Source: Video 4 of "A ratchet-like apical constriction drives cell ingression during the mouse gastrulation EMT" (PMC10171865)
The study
The authors film live mouse embryos cultured ex utero at about embryonic day 7.5 (mid- to late-streak stage) and study the surfaces and junctions of cells in the epiblast, an epithelial layer, in the region of the primitive streak, where mesoderm is formed.

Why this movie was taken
It is a close-up of the primitive streak region in an embryo carrying a ZO-1-GFP knock-in reporter, with no other treatment described. ZO-1-GFP labels tight junctions and so outlines the apical surfaces of epiblast cells. Contrast appears inverted, with signal dark on a pale background. Blue, red and green dots in the first frame mark three cells the authors chose to follow. Single panel; movies were analysed as maximum projections of confocal z-stacks (1 µm steps). One frame every 5 min for 60 min, with the time printed at the top; the file repeats frames, so only about 13 are distinct. No scale bar is visible, and the orientation of the embryo axes is not stated for this movie.

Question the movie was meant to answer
What, if anything, happens over time to the apical outlines of the three marked cells, and how do they compare with each other and with their neighbours?

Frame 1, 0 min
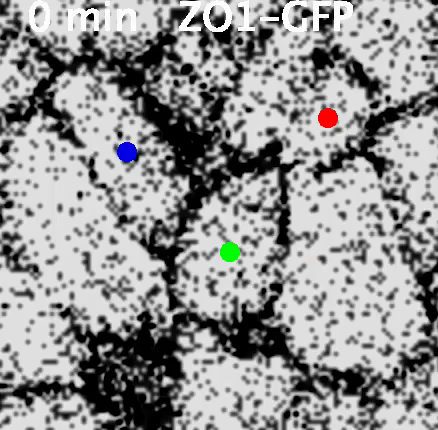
The epiblast is a pseudostratified epithelium whose apical surfaces face the embryo's cavity, and at the primitive streak its cells leave the layer basally to become mesoderm. ZO-1, a scaffold linking tight-junction proteins to cortical actin, rings each cell's apex, so this reporter shows how much surface a cell still holds and with whom it shares junctions. From other work, ingressing cells shrink the apex through actomyosin tension and junction remodelling while neighbours close over the space. The movie tests whether the three marked cells do this, and whether smoothly or in steps, together or separately.

At the start all three still hold open apical surfaces. One is elongated, and its tapered end reaches the central cell, a compact polygon wedged between larger neighbours. The third cell's border with an unmarked neighbour is barely resolved, so the two look like one broad outline; its own apex is probably only about half the central cell's. ZO-1 is uneven: thin along some edges, thick at the contact zone between the marked cells and on the central cell's opposite side. These patches might be junctions concentrated around already small apices, or sloping junctions flattened by projection. Noise makes weak edges uncertain, so a gap need not mean a lost junction. One frame cannot show which cells, if any, are committed to leaving.

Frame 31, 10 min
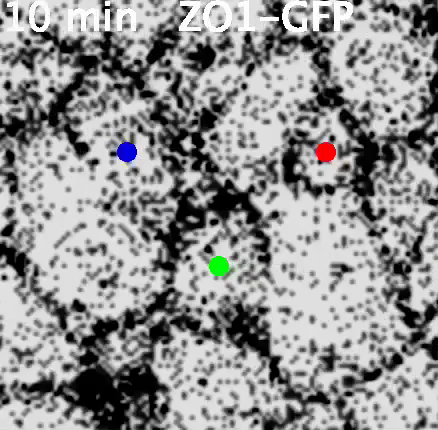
The marked cells are already constricting, and none is clearly ahead: the third and central cells each give up roughly a third of their apex in 10 min. For the third cell this leaves a small apex with heavy ZO-1 along part of its rim, since it began smallest; by 5 min a clear border separates it from its unmarked neighbour. The central cell loses some surface by 5 min and more by 10 min, mainly at its end nearest the third cell, where ZO-1 thickens. The large cell next to both stays broad.

The elongated cell probably shrinks too. Its edge with its large neighbour is a thin but traceable ZO-1 line at 0 and 5 min and is harder to follow at 10 min; I would not read that as junction loss, but it makes the amount uncertain.

Such shrinkage probably reflects actomyosin tension shortening individual junctions, with ZO-1 crowding as the perimeter contracts. Junction tilt in the projection could add to the thickening. No marked cell has left the surface, and the shrinkage could still reverse.

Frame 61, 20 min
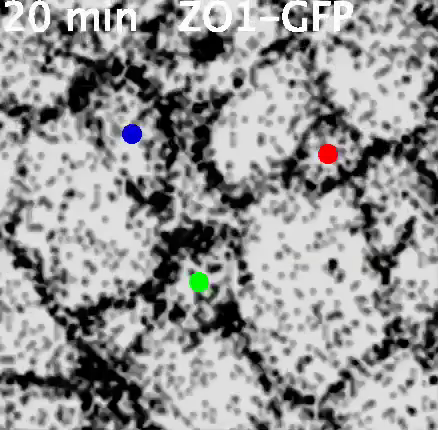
All three marked cells keep constricting, and the central cell now gives up the most surface, so that by 20 min each has lost about half its starting apex or more. The central apex loses both length and width through 15 and 20 min. Its border with the large neighbour beside the third cell advances inward, and that neighbour appears to spread into the ceded surface, which would keep the epithelium sealed. Heavy ZO-1 persists at opposite ends of the shrinking apex, consistent with junctions shortening unequally.

The third cell does not pause: inside a nearly continuous ZO-1 rim its apex loses about another third between 10 and 20 min, mostly after 15 min. Gradual loss without visible rebound would fit ratcheted constriction, in which each smaller apex is held, though myosin is not visible and 5 min sampling would miss short pulses.

The elongated cell withdraws the end that had reached the central cell and gains a thick ZO-1 arc at its far end, though its patchy edge with its large neighbour limits measurement. Into this retreat an unmarked cell opens a small apex between the elongated and central cells by 15 min and roughly doubles it by 20 min, so part of the ceded surface goes to a small cell.

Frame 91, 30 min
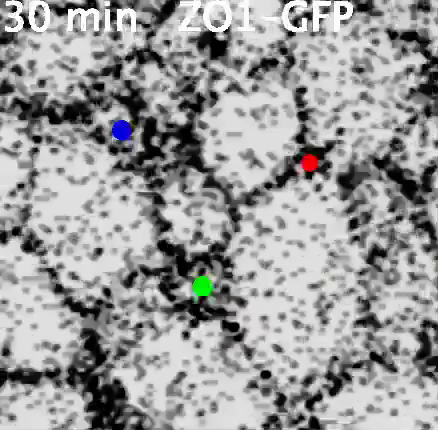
The third cell abruptly closes most of its apex, turning gradual shrinkage into collapse within one 5 min interval. Its open polygon at 20 min is a dense ZO-1 ring by 25 min and a compact spot by 30 min, where its neighbours' borders converge. The neighbours probably keep the epithelium sealed as they close in, while ZO-1 from the shrinking perimeter crowds together. The marker dot covers any remaining opening, and the cell body is unlabelled, so basal exit is not shown.

The elongated cell continues to shrink: its end nearest the central cell keeps receding, then its far arc draws in by 30 min, leaving a small apex. The border with its large neighbour advances into this space, although that neighbour gains no area overall. The central cell is reduced to a small apex inside heavy ZO-1. The unmarked cell between it and the elongated cell now has a clear, rounded outline and holds at least twice the surface it had at 15 min, so an apex here can widen while its neighbours constrict. All three marked cells thus constrict over the same period but approach closure at different times.

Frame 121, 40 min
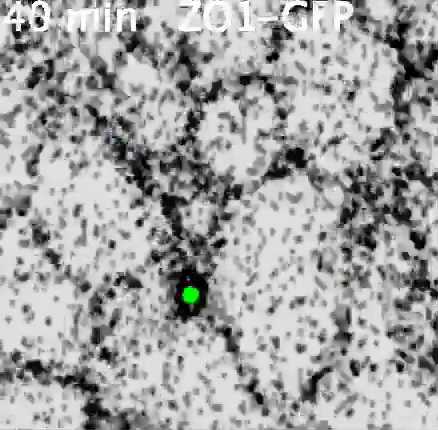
The third and elongated cells finish closing their apices, and the central cell is nearly closed, so the three cells give up the surface one after another. By 35 min the third cell has no resolvable opening, and its marker is gone. A dense ZO-1 spot persists there to 40 min, probably condensed junction material not yet dispersed or removed. The elongated cell is still a small ring at 35 min; by 40 min its marker has also gone, and ZO-1 lies along the large neighbour's border with no distinct apex. That border probably now includes new contacts between its former neighbours.

The central cell's ragged outline contracts to a thick ring by 35 min and a tighter, denser one by 40 min, as expected if ZO-1 crowds onto a shrinking perimeter. Constriction is not confined to the marked cells. The unmarked cell between the central and elongated cells reverses its earlier widening and loses about half its apex by 40 min. The larger cell between the elongated and third cells, steady until 35 min, loses roughly a quarter by 40 min. Basal exit remains an inference, since cell bodies are unlabelled.

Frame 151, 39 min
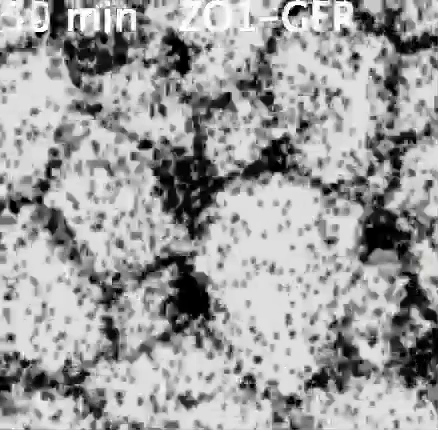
The central cell closes its apex by 45 min, so all three marked cells have now lost their resolvable apical surface, one after another. Its tight ring becomes a solid ZO-1 spot, and its marker is gone. The spot persists at 50 min where the surrounding cells' borders converge, probably because junction material is still condensed after closure. The third cell's remnant likewise persists, now joined to a nearly continuous border along its large neighbour.

The unmarked cell beside the central cell narrows further by 45 min, and by 50 min a dense ZO-1 cluster replaces its small outline. The cell between the former elongated and third cells keeps constricting, to about half its 35 min apex, but stays open. Across the broadest neighbour, an irregular ZO-1 cluster at 45 min compacts by 50 min; this might be a further apex closing, but no clear opening is seen first. Between the unmarked cell's cluster and the central spot, the two large neighbours come close together with little ZO-1 between them. This could be a young contact still gathering ZO-1, or a weak edge lost in noise. Only the neighbour that lay beside the third and central cells plainly stays broad; the one beside the elongated cell is now smaller than at the start, so apical loss extends to much of this group in differing degrees.

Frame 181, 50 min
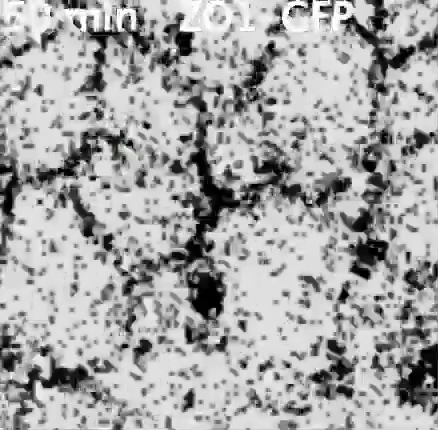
The two large neighbours now share a ZO-1-lined contact where cells between them have constricted, so the epithelium is rebuilding its tight-junction network. The unmarked cell's broad ZO-1 cluster condenses into a compact node by 55 min and a narrow, branched border by 60 min. The gap between it and the central spot remains weak at 55 min, then fills with a nearly continuous line. This favours the young-contact reading over simple noise loss, although a weak junction becoming detectable remains possible. The ZO-1 probably comes from fresh recruitment, spreading of condensed remnants, or both.

Clearing of remnants is uneven. The central spot has become more compact but is still dense about 15 min after closure, whereas the third cell's has merged into a patchy border. The patch across the broadest neighbour breaks into fragments along its edge, so whether a cell closed there stays uncertain. No marked cell visibly regains an apex. The cell between the former elongated and third cells stops shrinking and keeps a small open surface, so constriction here need not run straight to closure. A small unmarked cell on the central spot's other side also stays open. Basal exit remains unseen.

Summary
Epiblast cells at the primitive streak shrink their apical surfaces while their neighbours re-form the tight-junction network. ZO-1 shows this at the apex; the force is probably actomyosin tension, known from other work but unlabelled here. All three marked cells begin with open apices and constrict over the same first 20 min, each losing about half or more of its surface. They then close at different times. The third cell, smallest from the start, shrinks gradually and then collapses between 20 and 25 min, leaving a ZO-1 spot with no resolvable opening by 35 min. The elongated cell withdraws from the central cell by 15–20 min and loses its distinct apex by 40 min. The central cell closes by 45 min. Neighbours differ: the one beside the third and central cells stays broad, the one beside the elongated cell loses roughly a third or more, and the cell between the elongated and third cells halves its apex from 35 to 50 min, then holds. An unmarked cell beside the central cell first widens at least twofold from 15 to 30 min, then collapses to a ZO-1 cluster by 50 min. By 60 min the large neighbours share a ZO-1-lined contact there, while the central cell's dense remnant persists.

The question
All three marked cells progressively lose their resolvable apical surface within 45 min. Their shrinkage overlaps from the start, but closure is staggered: third, then elongated, then central. Nearby unmarked cells also shrink, to different degrees, so the loss is uneven rather than exclusive to the marked cells. The movie answers this clearly for apical loss (0, 20 and 30 min, then 35–45 min). It does not settle whether constriction is stepwise: the third cell's rate changes sharply at 20–25 min, but no clear pause is seen, and 5 min sampling, noisy edges and projection tilt prevent firm measurement. After the markers vanish, identity rests on position. Basal exit is not shown, because cell bodies are unlabelled; in the study's membrane-GFP movie, a cell whose apex disappears does move toward the mesoderm.

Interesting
1. Dense ZO-1 outlasts apical closure, for at least 15 min in the central cell, while the third cell's remnant merges sooner into a border. Junction material may be recycled or handed to neighbours at different rates. Persistence is fairly certain; its fate, and the total amount of ZO-1 under this saturated display, are not. Mosaic photoconvertible ZO-1 could show which cell owns the remnant.

2. The large neighbours' contact is weak at 50–55 min and ZO-1-lined by 60 min. New junctions may mature after neighbours meet, perhaps with a brief weakness in the seal. Confidence is moderate, since noise could hide a faint edge. Faster imaging with E-cadherin and a luminal tracer would test this.

3. One unmarked cell widens as its neighbours constrict, then collapses itself, and another halves its apex and stops. The widening could be passive stretch by constricting neighbours, which might in turn trigger contraction; chance or tilt is also possible with so few cells. In chick, ingression is amplified by a community effect between cells (PMC4029171). Timing statistics across many cells, and laser ablation or local optogenetic activation of contractility in one cell, could separate these.

